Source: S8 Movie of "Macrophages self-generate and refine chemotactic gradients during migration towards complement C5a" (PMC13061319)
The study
The authors place mouse bone marrow-derived macrophages (BMDMs) in Insall chambers, where two wells are joined by a bridge, and film how they move under different C5a conditions. Cells were stimulated with LPS the day before chemotaxis experiments.

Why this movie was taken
C5a has two cell-surface receptors, C5aR1 and C5aR2. PMX-53 is a noncompetitive antagonist that acts on C5aR1 but not C5aR2. Two panels side by side: left, an imposed 0-10 nM C5a gradient; right, the same gradient with 10 µM PMX-53 uniform throughout. In both, the top well was loaded with cells without C5a and the bottom well with 10 nM C5a, so C5a is set up to rise from top to bottom across the bridge. Time-lapse phase contrast with a 10x objective at 37 °C and 5% CO2; no fluorescent marker. One frame every 10 min; printed clock from 00:00 to 21:50 h. No scale bar visible.

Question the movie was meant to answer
Does blocking C5aR1 change how macrophages move in a C5a gradient, and if so, in what way?

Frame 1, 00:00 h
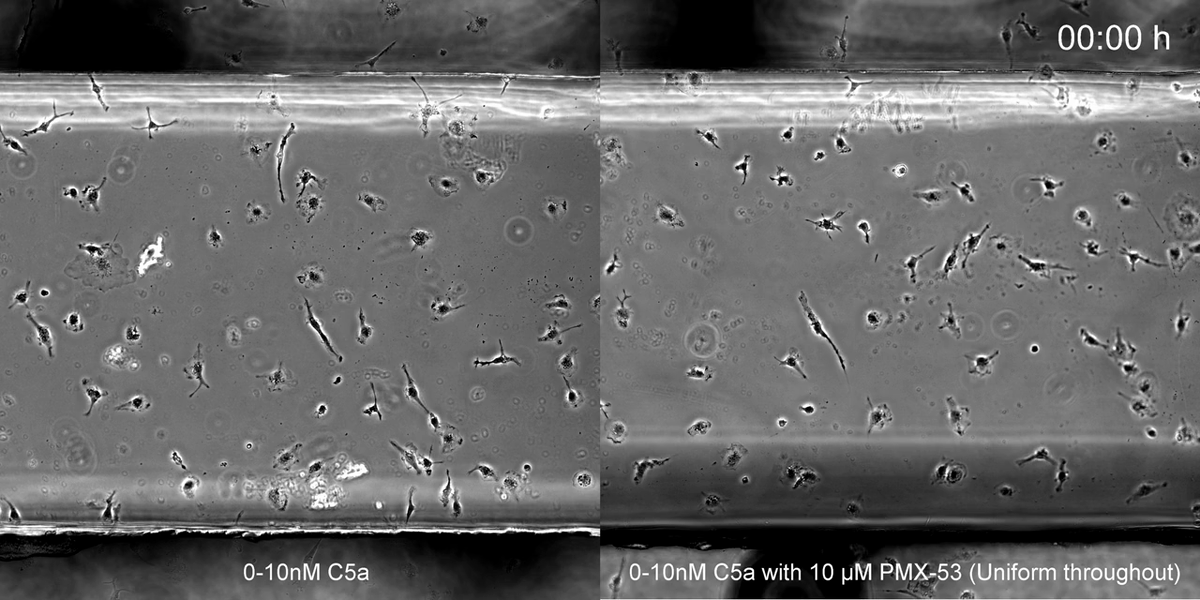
Bone marrow-derived macrophages, primed with LPS the day before, sit on the bridge between a C5a-free well and a well holding 10 nM C5a. Diffusion between the wells should expose each cell to slightly more C5a on the side facing the C5a well. In other work, C5aR1 couples mainly through Gi to PI3K, Rac and actin assembly, so uneven receptor occupancy can bias where a macrophage protrudes. C5aR2 does not couple to G proteins in the usual way; the human receptor takes up and degrades C5a (PMC2697321). PMX-53 blocks C5aR1 noncompetitively, so the rising C5a should not simply displace it. The comparison therefore asks whether steering, or movement itself, needs C5aR1; C5aR2 remains available in both conditions.

At the start, both populations are spread across the whole bridge at broadly similar density, with no crowding toward the C5a well. The cells are mixed in shape: some compact, some stellate with several competing protrusions, and a few stretched into long spindles, including in PMX-53, so the antagonist has not abolished spreading or elongation. In C5a alone, most of the few elongated cells already lie nearer the gradient axis than across it, whereas in PMX-53 their axes are mixed. With only about ten such cells per condition, this could be early alignment or chance, and an axis does not say which end leads. A single frame cannot show speed or direction.

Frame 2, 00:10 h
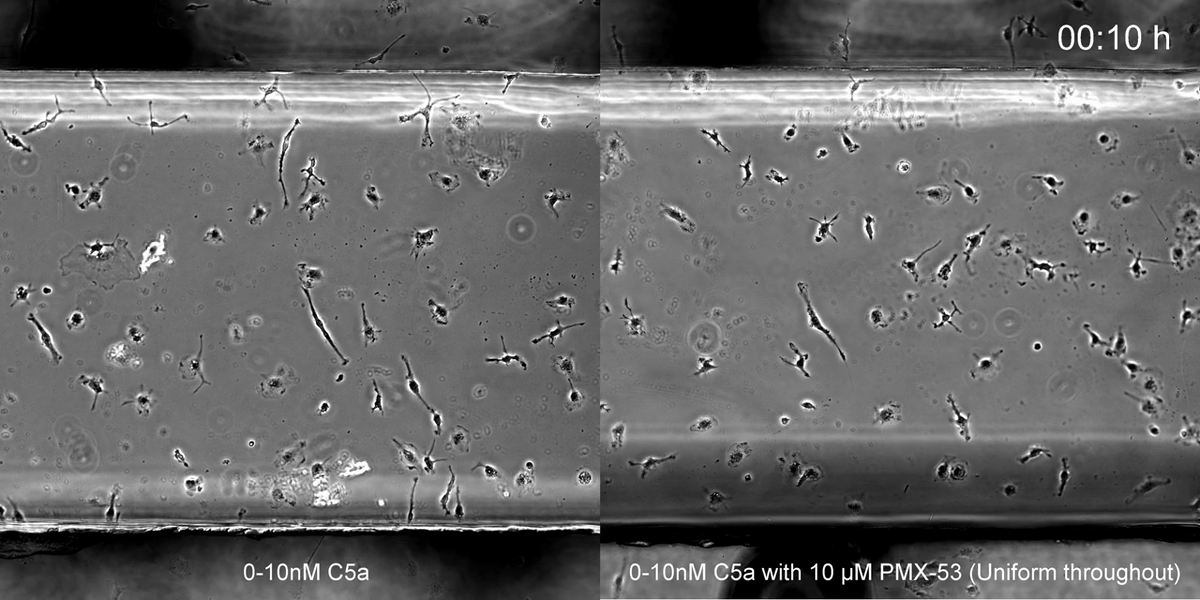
Over these 10 min, macrophages in both conditions remodel their protrusions more than they travel: most cell bodies stay within about a body length of where they were. In C5a alone, a spread cell near the C5a-free edge takes on a branched shape, while a neighbouring stellate cell lengthens its side arms across the expected gradient rather than along it. The long spindles persist, and one broad, thin lamella stays spread beneath or beside a compact cell.

With PMX-53, several cells also become more branched and others redraw their arms. If C5aR1 is effectively blocked, this early shape change does not need its signalling. It probably reflects basal Rac-driven actin assembly and integrin adhesion, perhaps supported by LPS priming or growth factor in the medium. Neither population shows a shared bias toward the C5a well. The gradient may still be developing, and one interval is too short to separate steering from random exploration.

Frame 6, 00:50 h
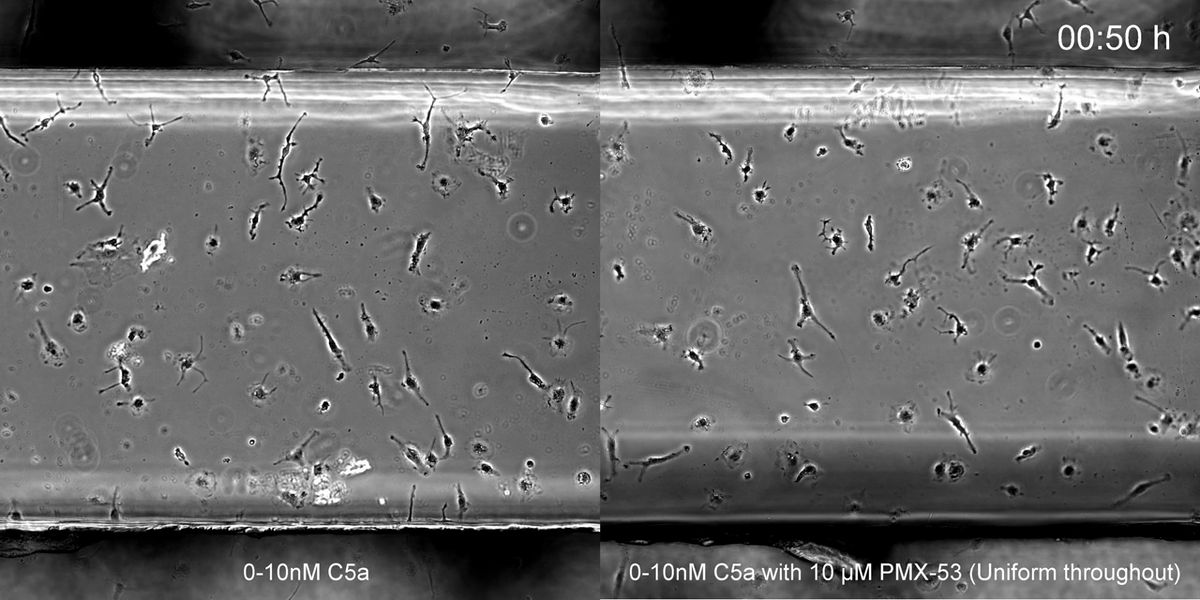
In C5a alone, some macrophages are now turning protrusion into short-range movement. The mid-bridge spindle pulls in its end on the C5a-free side while its opposite end advances slightly toward the C5a well, so front extension and rear release are coordinated. A stellate cell farther along the bridge resolves into an elongated form and shifts about a body length, obliquely toward that well. Actin assembly at one favoured front with myosin-driven contraction behind probably produces both steps. Other cells stay put: the broad lamella largely collapses, and another spindle shortens and spreads.

With PMX-53, macrophages remain active but mostly redraw their shape in place. The central spindle barely moves and broadens at its body, with a thin fibre trailing from one end, while a cell near the C5a well lengthens across the gradient. The antagonist therefore leaves protrusion and contraction working. The few downhill-to-uphill steps in C5a alone hint at steering, but neither population has shifted as a whole, so random exploration still explains them.

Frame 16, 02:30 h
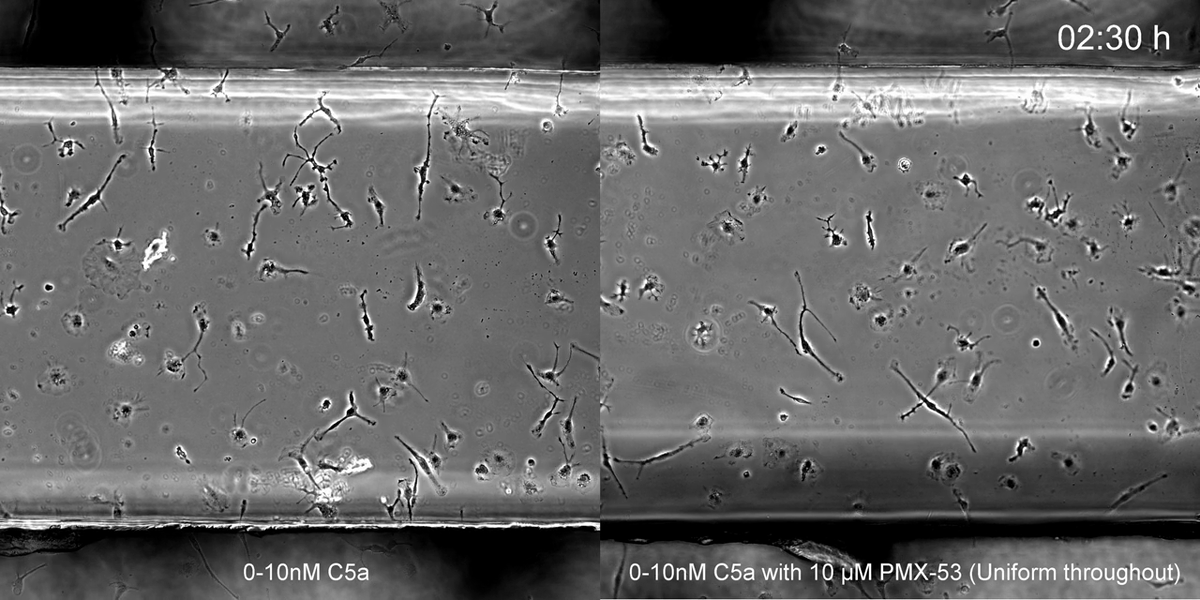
In C5a alone, a few macrophages now sustain polarity long enough to travel. The mid-bridge spindle keeps its bulky front toward the C5a well, draws its narrow tail after it and advances about one cell length, before its front splits into two arms. Persistent actin assembly at the front and contractile rear release would explain that run; the split probably marks renewed competition between protrusions. Nearer the C5a-free edge, other cells stretch roughly along the gradient, and one enters the bridge and branches among its neighbours. The response is not uniform, however: a stellate cell pushes its broad front toward the C5a-free side, trailing long arms behind, and the lamella that had collapsed spreads again.

With PMX-53, the central spindle still advances little, but another stellate cell elongates and moves obliquely toward the C5a well. Polarised movement therefore survives the antagonist, and uphill steps alone do not prove C5aR1-dependent steering. Neither population has accumulated near the C5a well.

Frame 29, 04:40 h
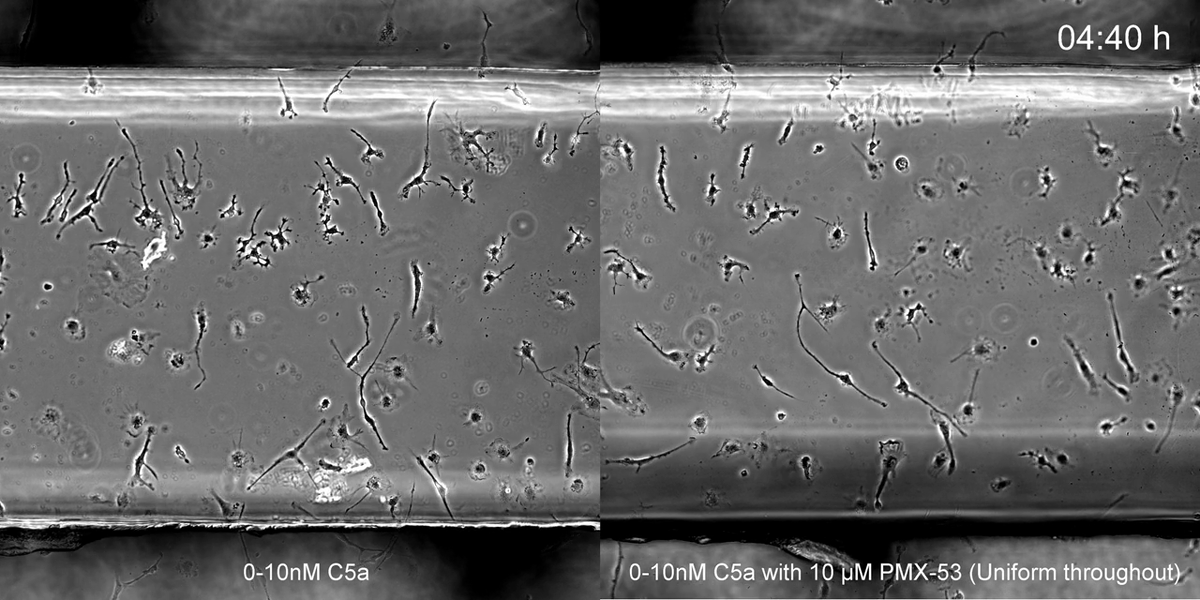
In C5a alone, macrophages near the C5a-free edge are now moving in one direction together, the first local sign of shared steering: their net travel toward the C5a well is roughly twice what it was in the first two and a half hours. Several stretch side by side along the expected gradient, with bodies shifted onto the bridge and thin tails behind. The long spindle farther along this edge also brings its body toward the C5a well while its tail stays anchored. Graded C5aR1 signalling could stabilise C5a-facing fronts, although spreading from a crowded edge could also bias movement inward. The linked cells between them pull apart into compact, branched forms, so not every cell commits. The mid-bridge cell whose front had split keeps two rival arms for about two hours and hardly travels, then withdraws one and becomes a single-fronted spindle facing the C5a well by 04:40; a second spindle coming up behind touches its rear, so contact might contribute.

With PMX-53, the central spindle slides its body well forward as its far tail stays fixed, so its earlier stillness was temporary. Some neighbours also move toward C5a, but another moves toward the C5a-free side, drawing in its trailing process. Motility clearly persists under the antagonist; its directions look mixed. Neither population has gathered near the C5a well.

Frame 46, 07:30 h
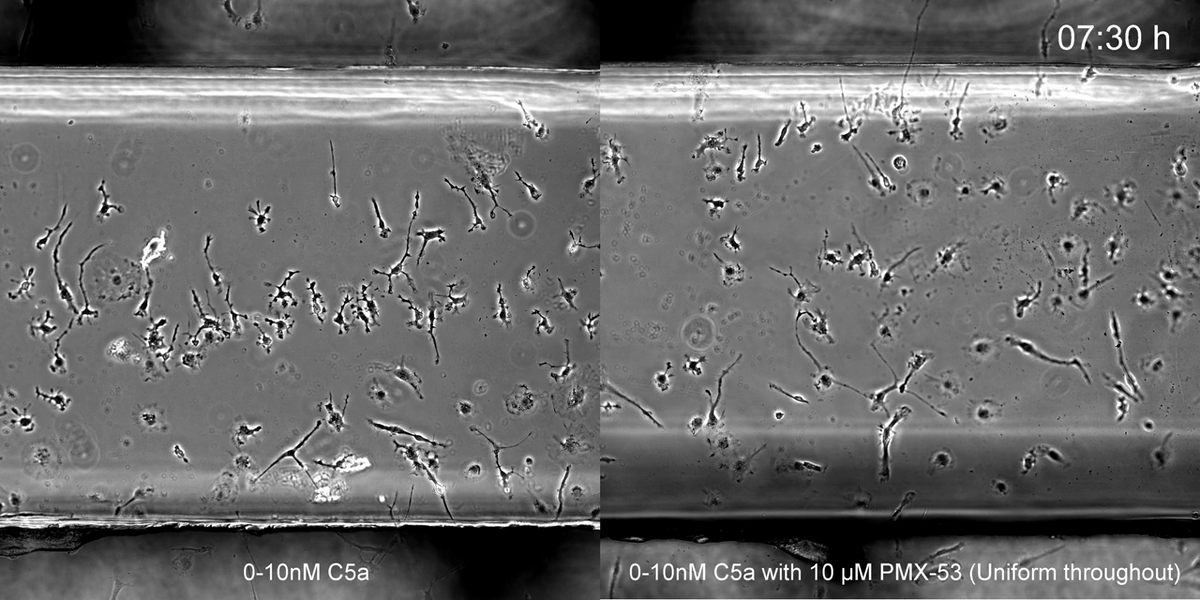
In C5a alone, the shared orientation has become collective migration: macrophages from near the C5a-free edge now advance as a band into mid-bridge, leaving the area behind them sparse. Most carry branched fronts toward the C5a well, and stragglers follow with thin tails trailing. The clearing behind makes simple spreading from a crowded edge less likely: in a no-C5a control from the same study, macrophages spreading from the loaded well stay densest at its edge. Macrophages between the band and the C5a well remain scattered, some stretched across the gradient. A static gradient does not readily explain so compact a band; probably the cells remove C5a locally, steepening the gradient where they are and carrying it forward, as modelled and tested for other cells that deplete their attractant (PMC4794234). Ligand was not imaged, so this is inference.

With PMX-53, macrophages still extend, branch and shift, but no band forms, and cells remain dispersed up to the C5a-free edge. Their movement is not directionless, however: on average they drift toward the C5a well at about 2% of the bridge per hour, half the 4% or so in C5a alone. Blocking C5aR1 thus appears to spare motility while weakening and desynchronising steering; whether the residual bias comes from incomplete block, another cue or inward spreading is open.

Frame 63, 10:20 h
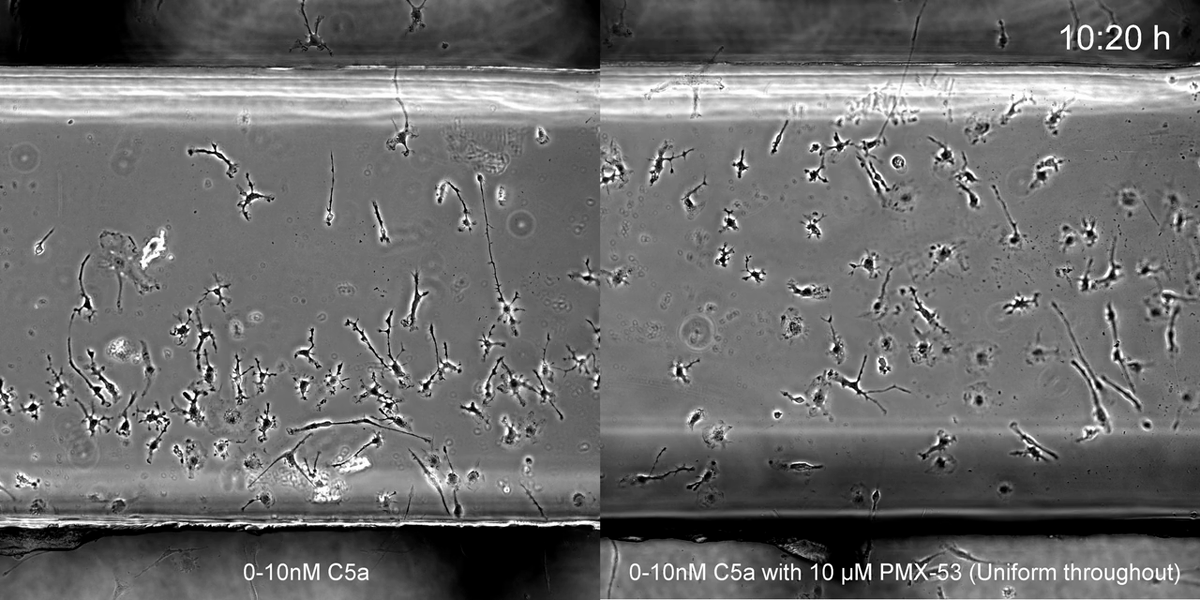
The macrophages in C5a alone keep advancing as a population: the band's centre moves roughly another fifth of the bridge toward the C5a well, and the area behind it stays sparse. Continued depletion of C5a by the cells could carry the gradient forward with them, but the band is now looser, partly because it has mixed with macrophages already ahead. Higher receptor occupancy nearer the source might also weaken steering.

One straggler carries its branched front far forward while its rear stays attached, drawing out a very long thin tail: protrusion outpaces adhesion release. Two spindles behind the band hardly travel, so not every cell follows. Meanwhile, new cells cross the C5a-free edge and move inward, perhaps sensing residual C5a or simply exploring.

With PMX-53, macrophages continue branching, stretching and shifting individually, yet remain dispersed up to the C5a-free edge. This strengthens the case that C5aR1 is needed for coordinated directional migration rather than basic motility.

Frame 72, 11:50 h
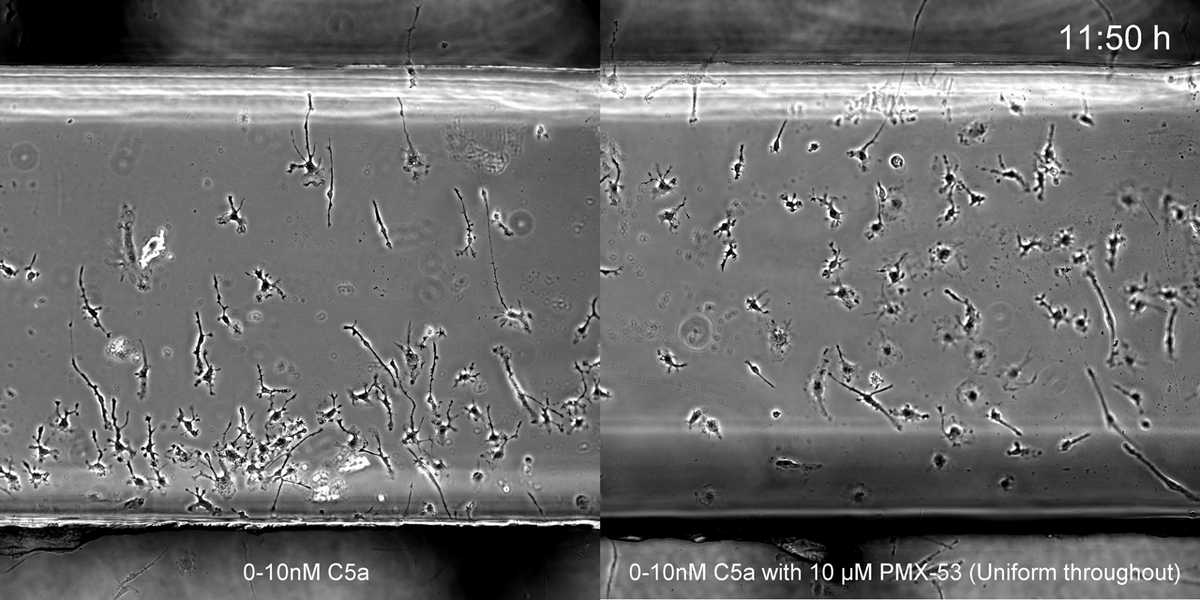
The C5a-exposed macrophages keep steering strongly, and their band advances roughly another seventh of the bridge, now massing close to the C5a well. The pace is at least as fast as before and the cells are packing together again, so the earlier suggestion that high receptor occupancy was weakening steering looks doubtful. Local C5a depletion could still be keeping the gradient steep around them. The long spindle that lay across the gradient retracts one end and swings obliquely as the band reaches it, then is crowded by neighbours; it may be responding to C5a, contact or both. Debris may hold some cells in the densest cluster, but the advance spans the whole bridge.

Behind, the long-tailed straggler and other spindles hardly move, while a newcomer crosses from the C5a-free well, trailing a long tail.

With PMX-53, macrophages branch and stretch, and one spindle lengthens toward the C5a well, but the population stays dispersed without accumulating there.

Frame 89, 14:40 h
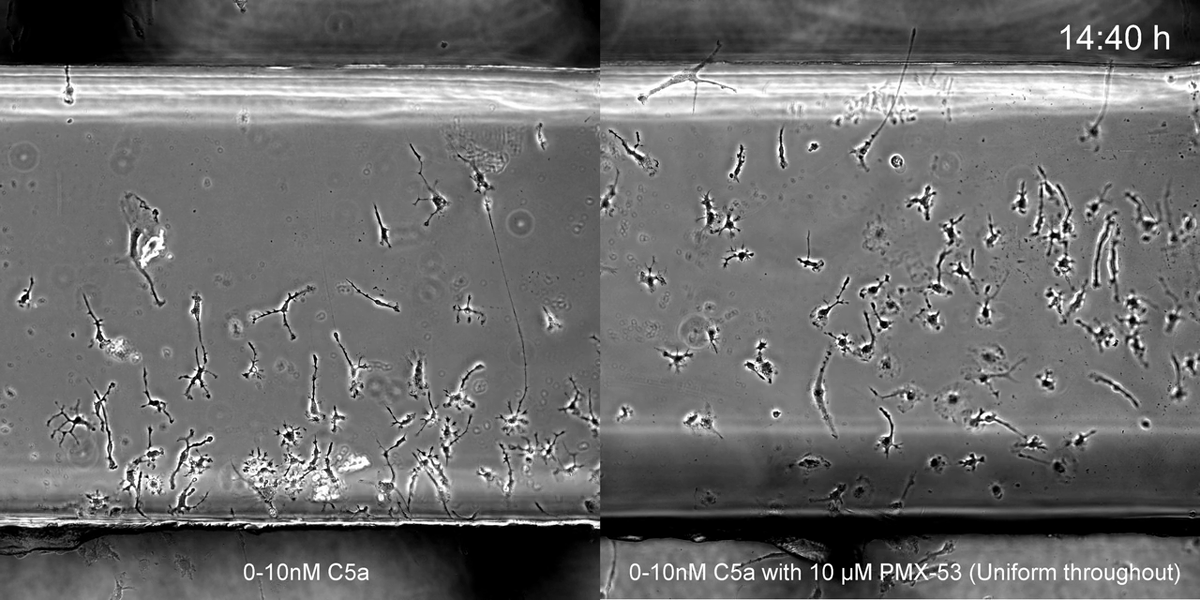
The macrophages in C5a alone have followed the gradient to its end. The leading cells first pack along the margin of the C5a well, then thin out there, and one stretch of that margin is nearly empty by 14:40. They have probably crept over the edge into the well, although detachment could also remove some. Cells behind are still steering: a branched latecomer with a trailing tail runs about half the bridge in under three hours, so directional information probably persists, or has re-formed, in the band's wake. The long-tailed straggler, which seemed stalled, also advances about a fifth of the bridge while its rear stays fixed, stretching its tail still further; failed adhesion release, not lost direction, is probably what holds it. One spindle barely moves, so responses still differ.

With PMX-53, macrophages near the C5a-free edge now begin to move inward together. Neighbours briefly link into a row across the gradient, several become parallel spindles along it, and the third of the bridge nearest the C5a-free edge loses nearly half its cells while the zone ahead fills. This resembles the band in C5a alone, but comes about seven hours later and is much looser. Collective guidance is therefore delayed and weakened rather than abolished; incomplete block or a cue that does not need C5aR1 could explain it. Simple spreading fits the clearing poorly.

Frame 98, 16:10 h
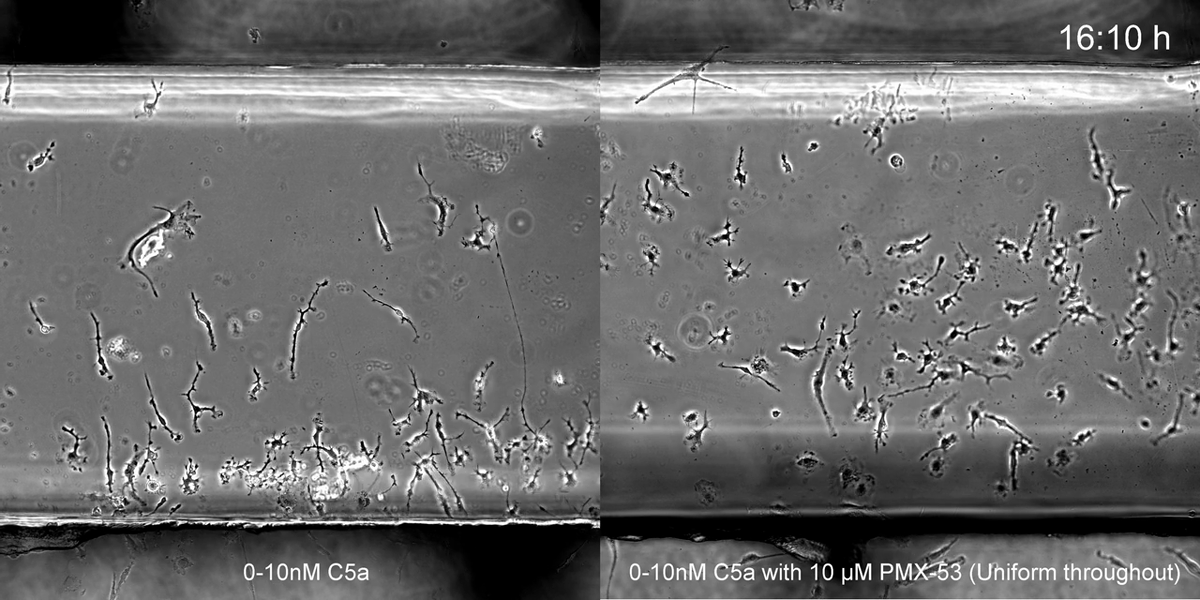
The macrophages in C5a alone now hold their position at the top of the gradient: the dense population beside the C5a well persists and does not drift back, while nearby stragglers join it. Directional information still seems to reach some cells behind. One stellate macrophage lengthens and travels about a fifth of the bridge toward that well, and newcomers cross from the C5a-free well. Polarity alone is not enough, however: another stellate cell quickly becomes a long spindle along the gradient, then hardly moves, perhaps because adhesion restrains its rear.

The very long tail stays anchored while a branched macrophage, migrating from nearer the C5a-free edge with a tail of its own, reaches the tail's rounded upper end by about 15:20 and stays in contact as it moves past. The contact may help loosen the anchor, or simply coincide with the start of its release.

With PMX-53, the parallel spindles shorten and branch as the loose group keeps moving into mid-bridge, and ground near the C5a-free edge stays sparse. Individuals still differ: one edge cell withdraws its process and shifts toward the C5a-free side while another moves inward. The group's net drift is toward the C5a well, so some common direction survives the antagonist, although no crowd reaches the well.

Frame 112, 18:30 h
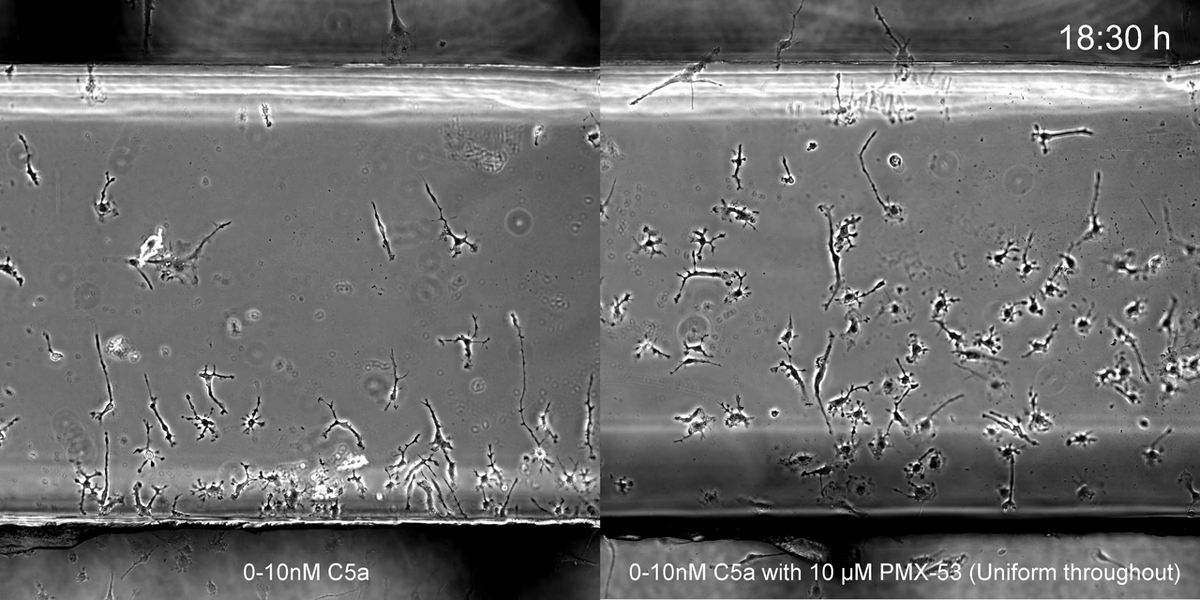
The macrophages in C5a alone keep feeding the population beside the C5a well, and the latecomers show that steering tolerates repeated repolarisation. One long spindle branches, stretches across the gradient, then chooses a C5a-facing arm again, ending about a fifth of the bridge nearer the well. Its competing fronts are probably re-biased by C5aR1 signalling. A newcomer from the C5a-free edge also turns sideways before continuing inward.

The branched neighbour leaves the long tail's upper end and migrates independently toward the C5a well, while the tail, with its own rounded end, finally gives way. It shortens mostly within the first 50 min, then nearly stalls, consistent with abrupt adhesion release followed by renewed anchorage.

With PMX-53, two touching spindles part: one moves toward C5a, trailing a tail, while the other turns across the gradient. Another cell moves inward from the C5a-free edge. The population keeps creeping from mid-bridge toward the C5a side and leaves the C5a-free side sparse, but stays spread over a wide zone. Individual polarity and a weak shared drift therefore persist, without a dense crowd at the C5a well.

